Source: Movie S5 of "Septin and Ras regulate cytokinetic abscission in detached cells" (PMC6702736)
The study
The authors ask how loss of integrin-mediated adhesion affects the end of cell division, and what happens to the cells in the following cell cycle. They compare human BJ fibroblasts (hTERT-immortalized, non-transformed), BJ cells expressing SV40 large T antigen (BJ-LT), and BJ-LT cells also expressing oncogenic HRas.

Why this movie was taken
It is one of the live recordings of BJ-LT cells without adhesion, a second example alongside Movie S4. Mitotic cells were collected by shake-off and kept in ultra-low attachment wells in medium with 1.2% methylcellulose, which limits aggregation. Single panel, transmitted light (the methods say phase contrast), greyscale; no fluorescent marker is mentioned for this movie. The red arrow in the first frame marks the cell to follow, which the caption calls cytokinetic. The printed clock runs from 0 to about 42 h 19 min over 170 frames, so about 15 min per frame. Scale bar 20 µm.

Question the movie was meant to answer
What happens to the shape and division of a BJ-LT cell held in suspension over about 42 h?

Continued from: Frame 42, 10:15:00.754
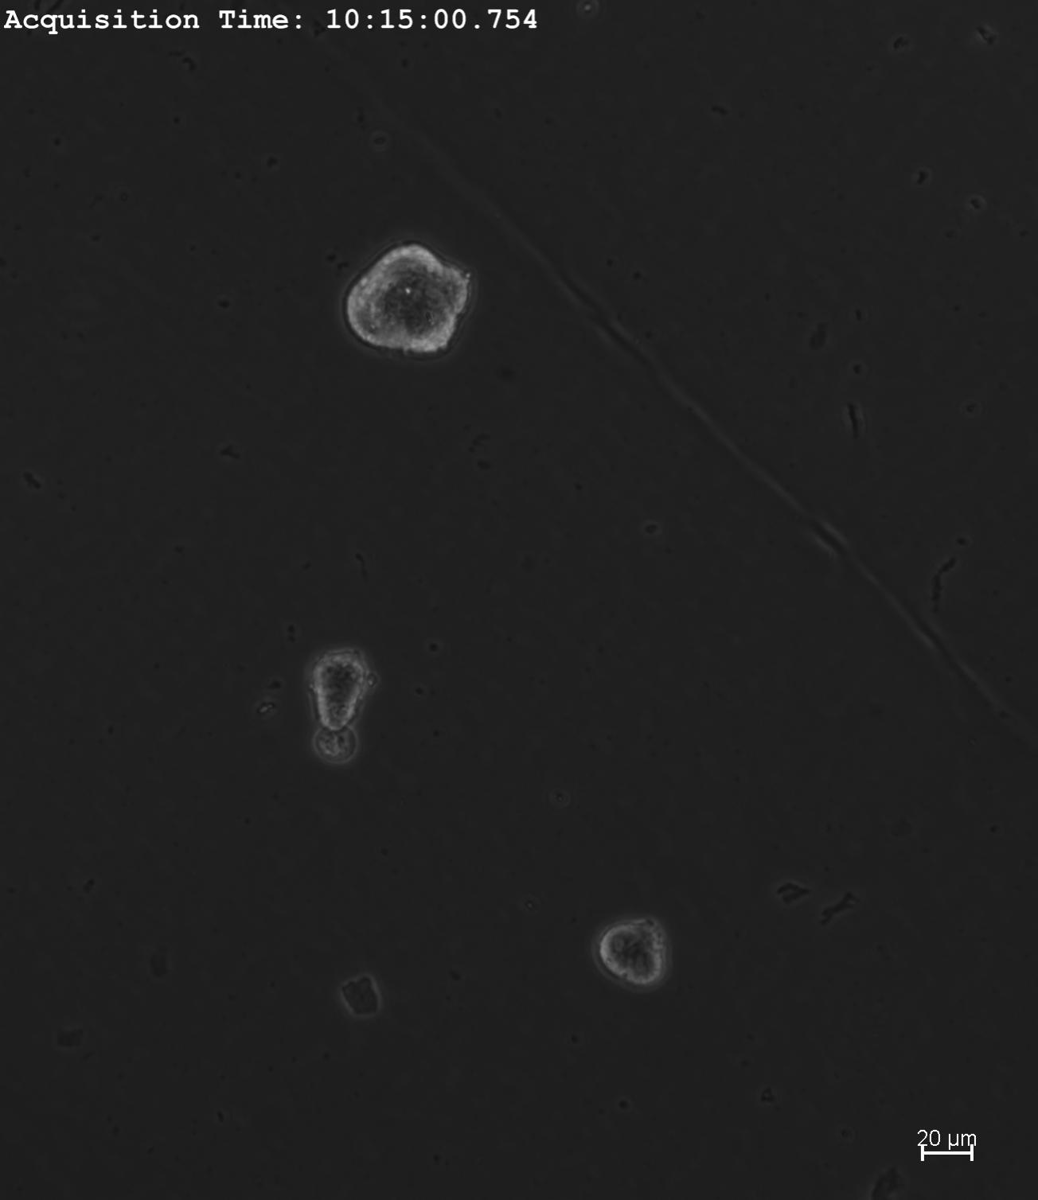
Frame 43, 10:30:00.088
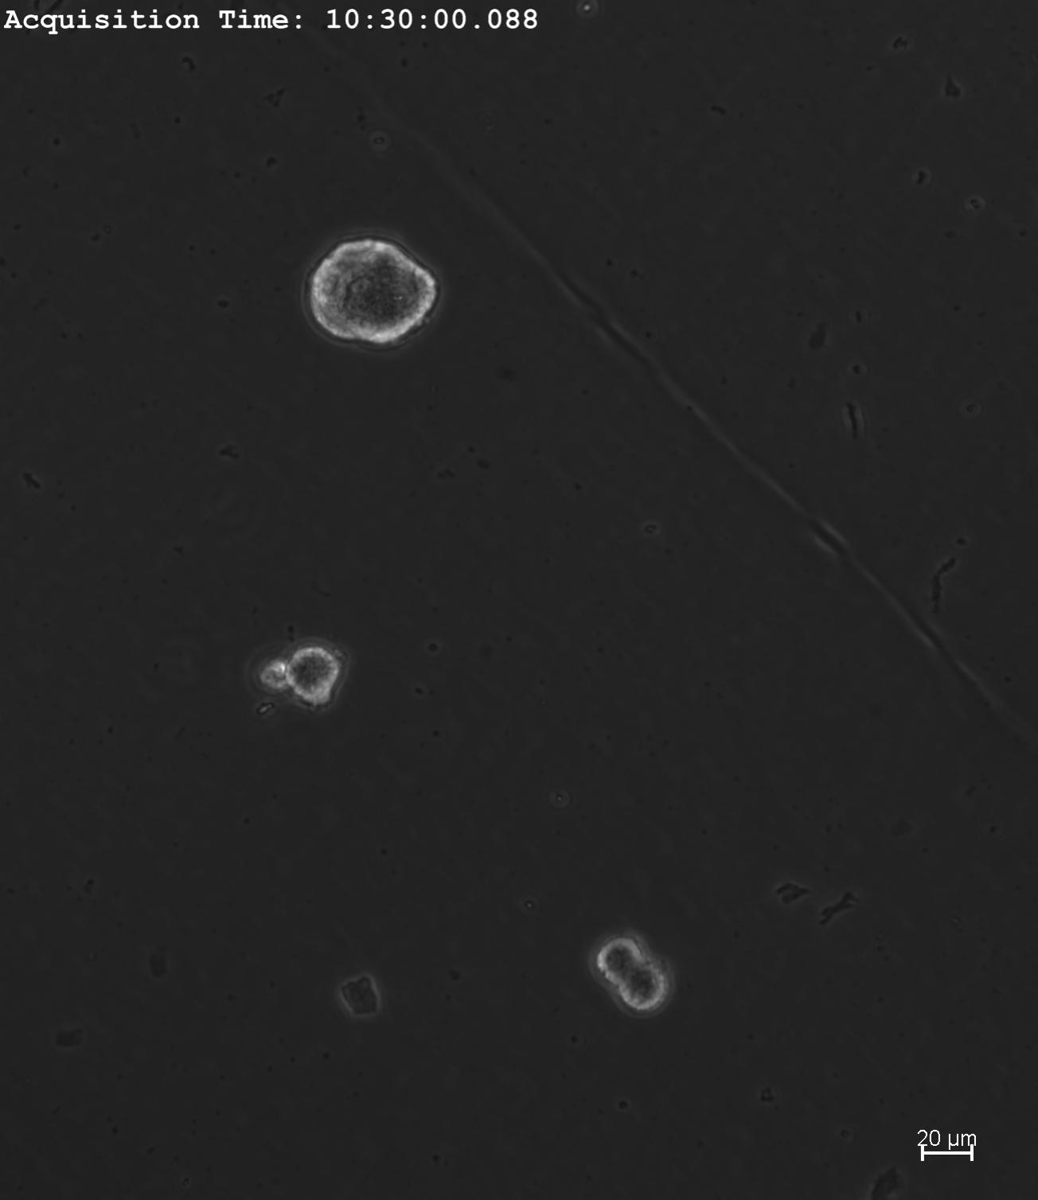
The arrowed cell has become a clear dumbbell within 15 minutes, its strongest division-like shape so far. The D-shaped body of about 25 µm is now about 33 by 19 µm, with two rounded lobes of similar size, notches on opposite sides and a dark centre in each lobe. Tumbling alone should not turn a dumbbell 19 µm wide into a body 25 µm across both ways, so its shape has probably changed. Actomyosin may be contracting again around the old division plane, or two pressed daughters may each be rounding up. The 10 h dent, which I dismissed, may have been an early part of this cleft. The waist remains broad, so separation is not shown, and such clefts have disappeared before.

The neighbour rounds up from its pear shape while its companion swings to its flank, so the taper was transient. The aggregate smooths without shrinking in outline, probably as cortical tension and cell–cell adhesion even out its surface.

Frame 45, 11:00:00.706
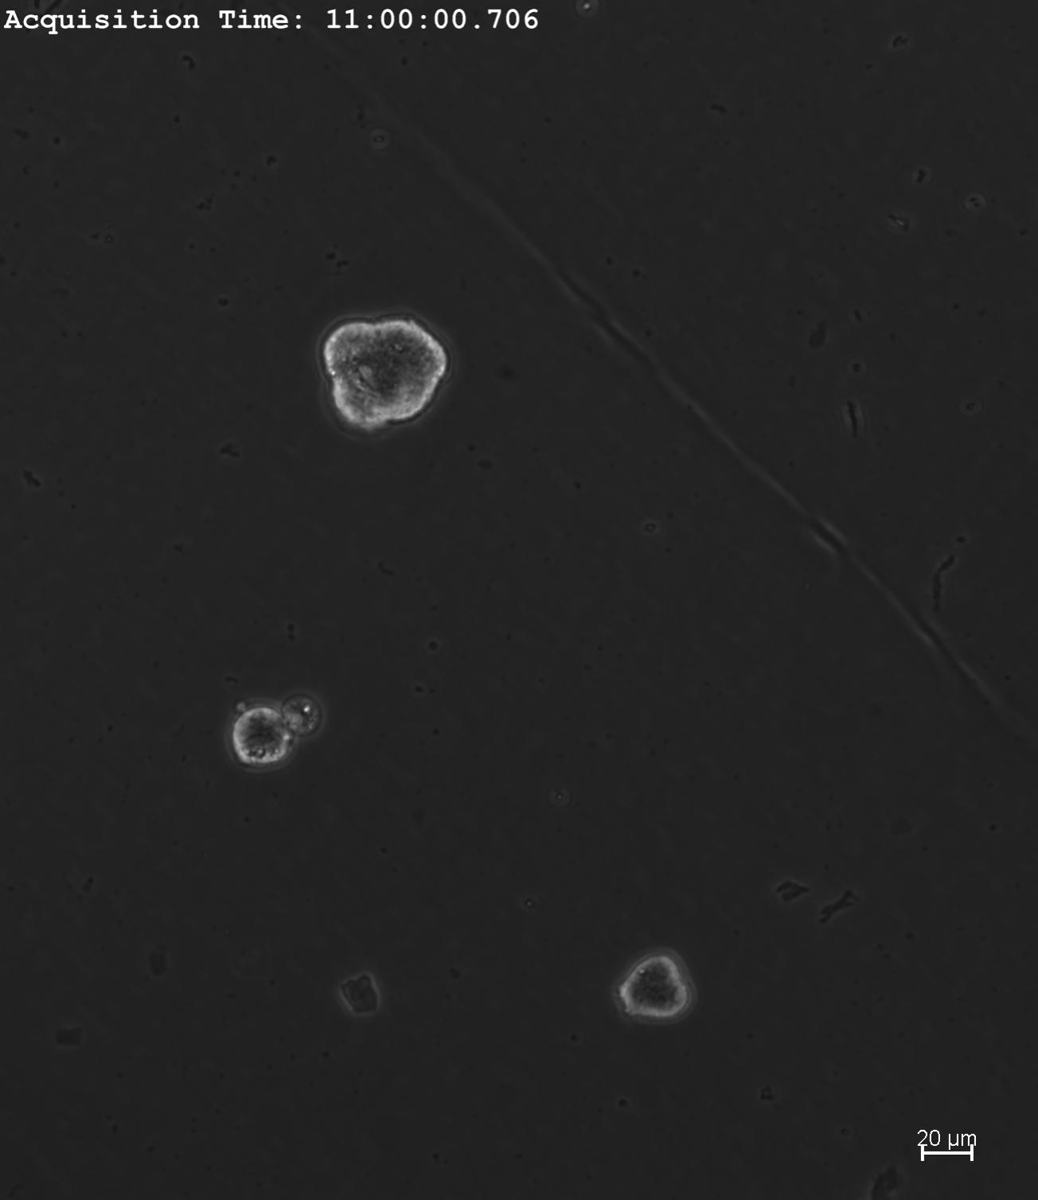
The arrowed cell's lobes do not separate, and the cleft between them is hidden again. The dumbbell of about 33 by 19 µm shortens by 10 h 45 min to a capsule of about 28 by 20 µm with barely any waist, and is now a rounded triangle of about 27 by 25 µm, with a dark interior no cleft visibly divides. The two lobes may have pressed back together while the body turned; the triangle is too broad for a simple end-on view, so the cortex has probably also reshaped one or both lobes. Relaxation of a partial furrow, letting cytoplasm flow back through a wide waist, would look similar. The views cannot choose between these, but nothing here shows abscission.

The neighbour's companion crosses to the opposite flank in 30 minutes, again indicating that the pair turns. It now looks swollen and pale around a bright granule, probably from failing membrane integrity in a dying body, unless focus differs. The aggregate regains notches, so its smoothing was temporary and not lasting compaction.

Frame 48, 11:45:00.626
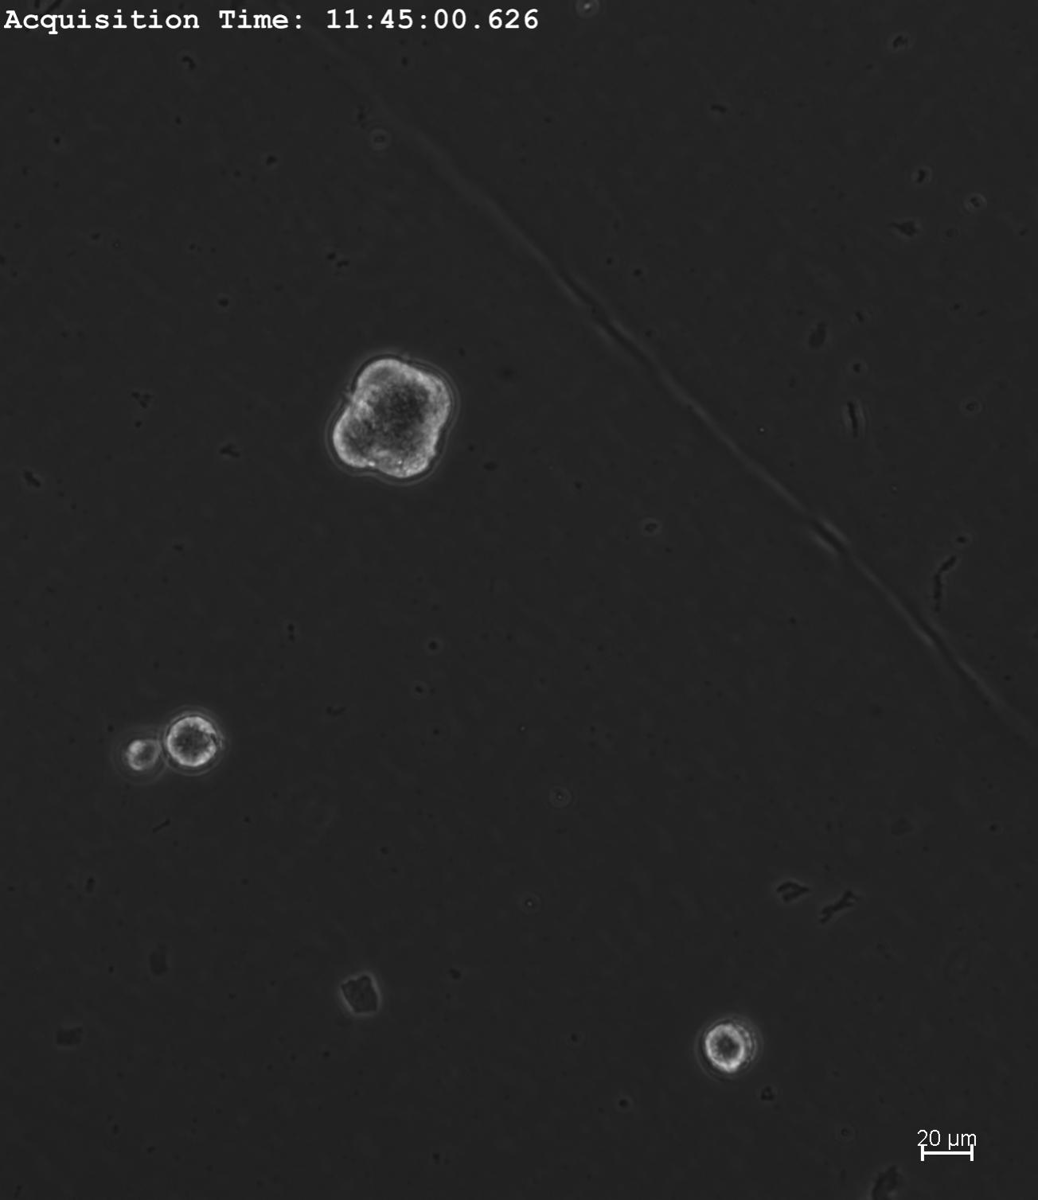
The arrowed cell is two-lobed again. It is a short oval at 11 h 15 min and a deeply notched dumbbell of about 30 by 17 µm at 11 h 30 min, with a dark centre in each lobe and a bright boundary between them. Now it shows a bright ring about 18 µm wide, with a second, fainter rim offset behind one side. That is what one lobe in front of the other would look like, so the roundness probably comes from an end-on view. A lasting constriction that tumbles explains this latest step well. The broad triangle at 11 h still suggests that the shape also changes. Two daughters pressed together or still bridged are now the most plausible reading, but abscission is not shown.

The neighbour smooths into a sphere, while its companion swings across and ends compact, with little or no visible contact. That weakens my inference of swelling, which may have reflected focus. The aggregate stays cohesive as its lobes shift.

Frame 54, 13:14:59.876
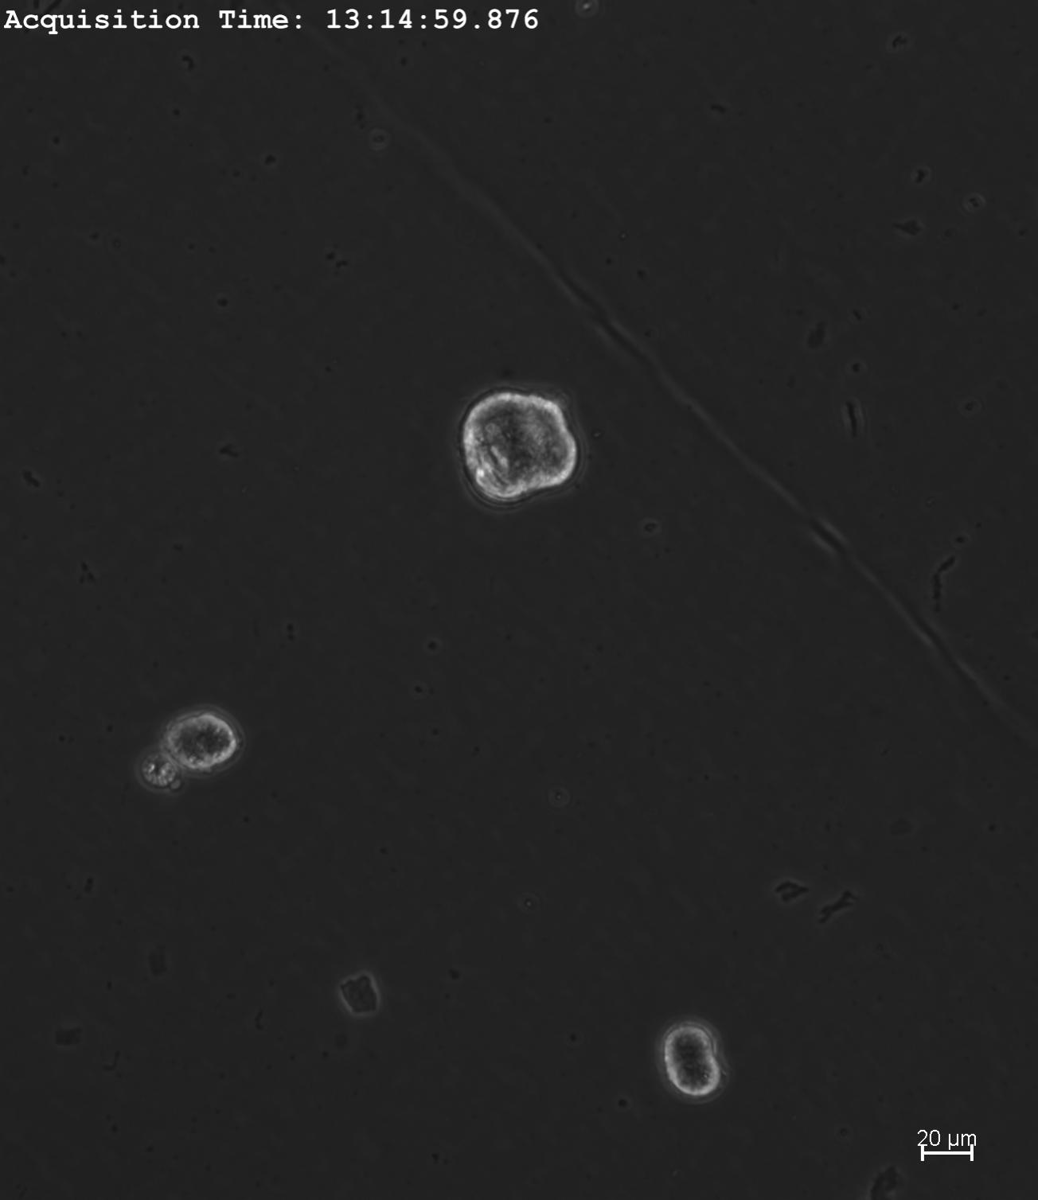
The arrowed cell remains a joined two-lobed body, more than 13 hours after recording began. It turns from the end-on ring into an oval by 12 h and shows a seam between two lobes at 12 h 15 min and both notches by 12 h 45 min, so the 11 h 45 min roundness was probably orientation, not relaxation. The waist then deepens little. The cell is now about 30 by 22 µm with a distinct notch on only one side, and the dark interior looks continuous across it. A retained furrow with its lobes pressed together fits the returning seam best, probably with one nucleus in each lobe. A shallower, stalled furrow remains possible, and abscission is not shown.

The neighbour's companion crosses it and is touching it again by 12 h 15 min, so the apparent gap was not detachment. The companion becomes packed with bright granules, which suggests dying, whereas the neighbour briefly stretches into a taper and rounds to an oval, probably through cortical contractility.

The aggregate loses its four-lobed outline but keeps an internal seam, probably a cell–cell boundary. A pointed protrusion at 13 h is gone by 13 h 15 min, suggesting transient surface activity.

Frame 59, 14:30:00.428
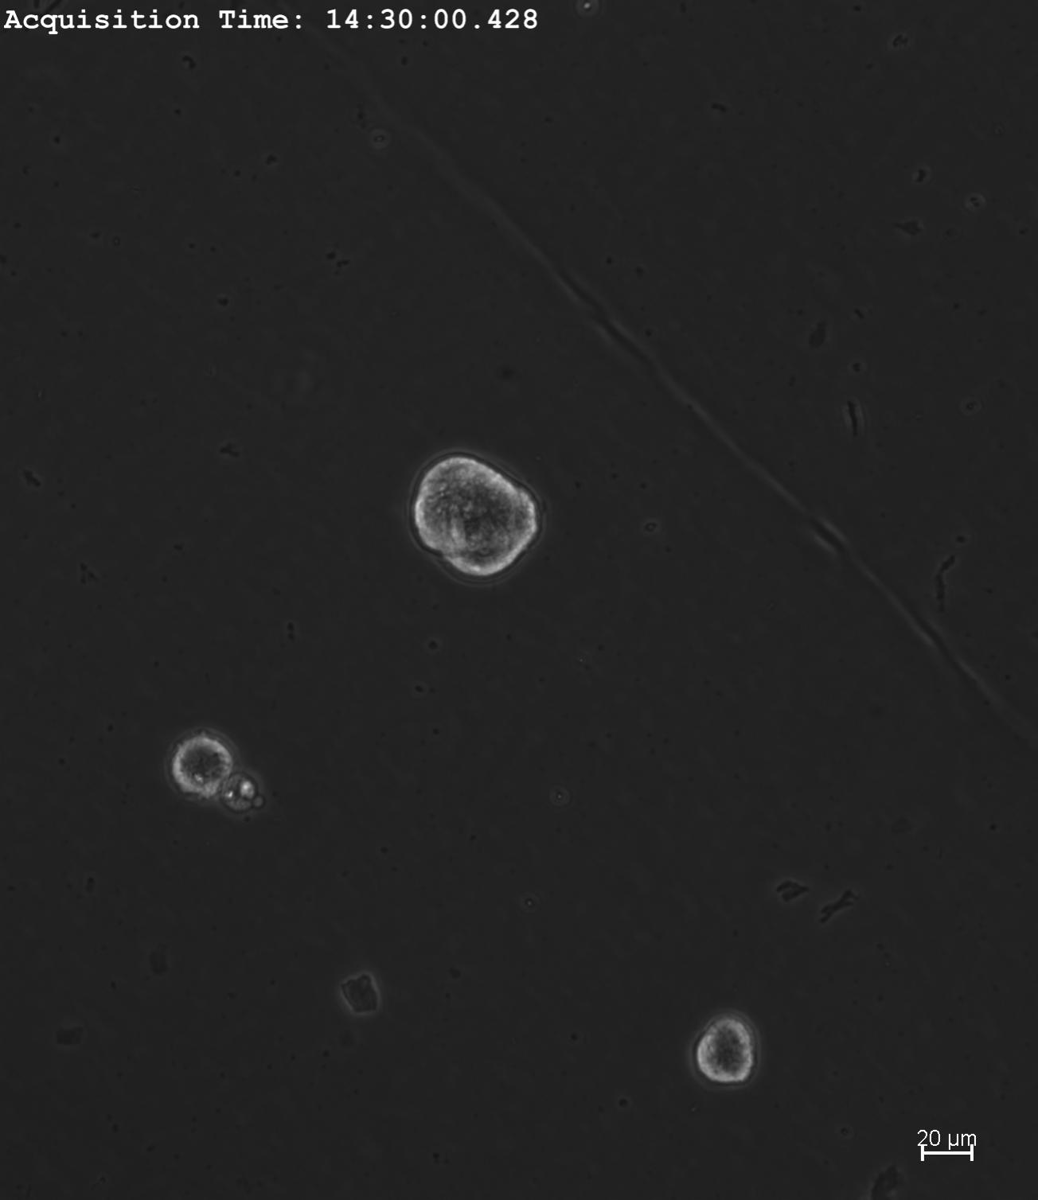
The arrowed cell still shows no separation after fourteen and a half hours, and no deeper constriction comes into view. The one-sided notch fades into an oval by 13 h 30 min, the cell looks compact and angular at 13 h 45 min, and it is a capsule with only a faint waist at 14 h. It then rounds up and is now an egg about 26 by 23 µm, with no cleft across its dark interior. Tumbling explains much of this alternation, but the tapered end suggests uneven cortical tension too. Because clefts in this cell have vanished and returned before, these smooth views do not show that the furrow has regressed, and the number of nuclei is not visible.

The neighbour tapers toward its companion at 13 h 45 min. By 14 h a granular fringe projects away from that contact, and half an hour later the cell is round. Its own polarised cortex may therefore drive such tapers, rather than traction from the companion, which still carries bright granules and small vesicles, as a dying cell would.

The aggregate's scalloped edge smooths, then a notch and seam return, so its cells stay attached without lasting compaction.

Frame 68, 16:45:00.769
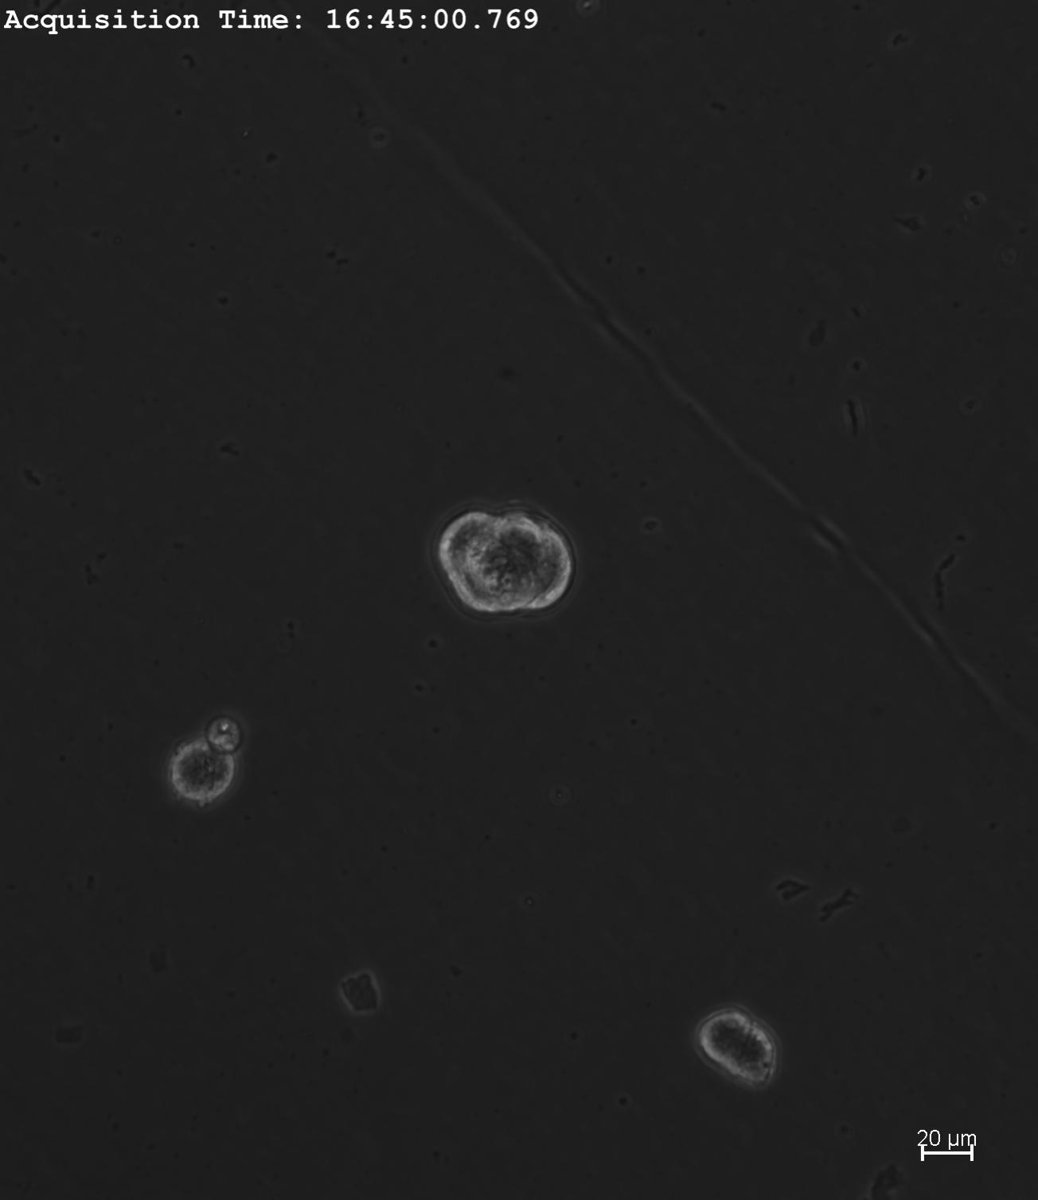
The arrowed cell is still two joined lobes. Its egg shape at 14 h 30 min gives way by 15 h 15 min to an elongated body about 36 µm long, and at 15 h 30 min two similar lobes with dark centres face each other across a bright boundary. That boundary fades into a capsule by 16 h, reappears at 16 h 30 min and is indistinct again now. A persistent cleft seen from changing angles probably explains this best. The cell is therefore probably two daughters still joined at a narrow neck, as in BJ fibroblasts in suspension, where a septin ring remains on the ingressed membrane after the midbody has dissolved (PMC5823655). A wider constriction remains possible, and abscission is not shown.

The neighbour's companion sits farther out at 15 h with a small vesicle between them, then returns to contact and swings to the opposite side, so they are probably loosely tethered. The aggregate protrudes and retracts lobes while curved seams appear inside it, probably cells sliding against each other without losing cohesion.

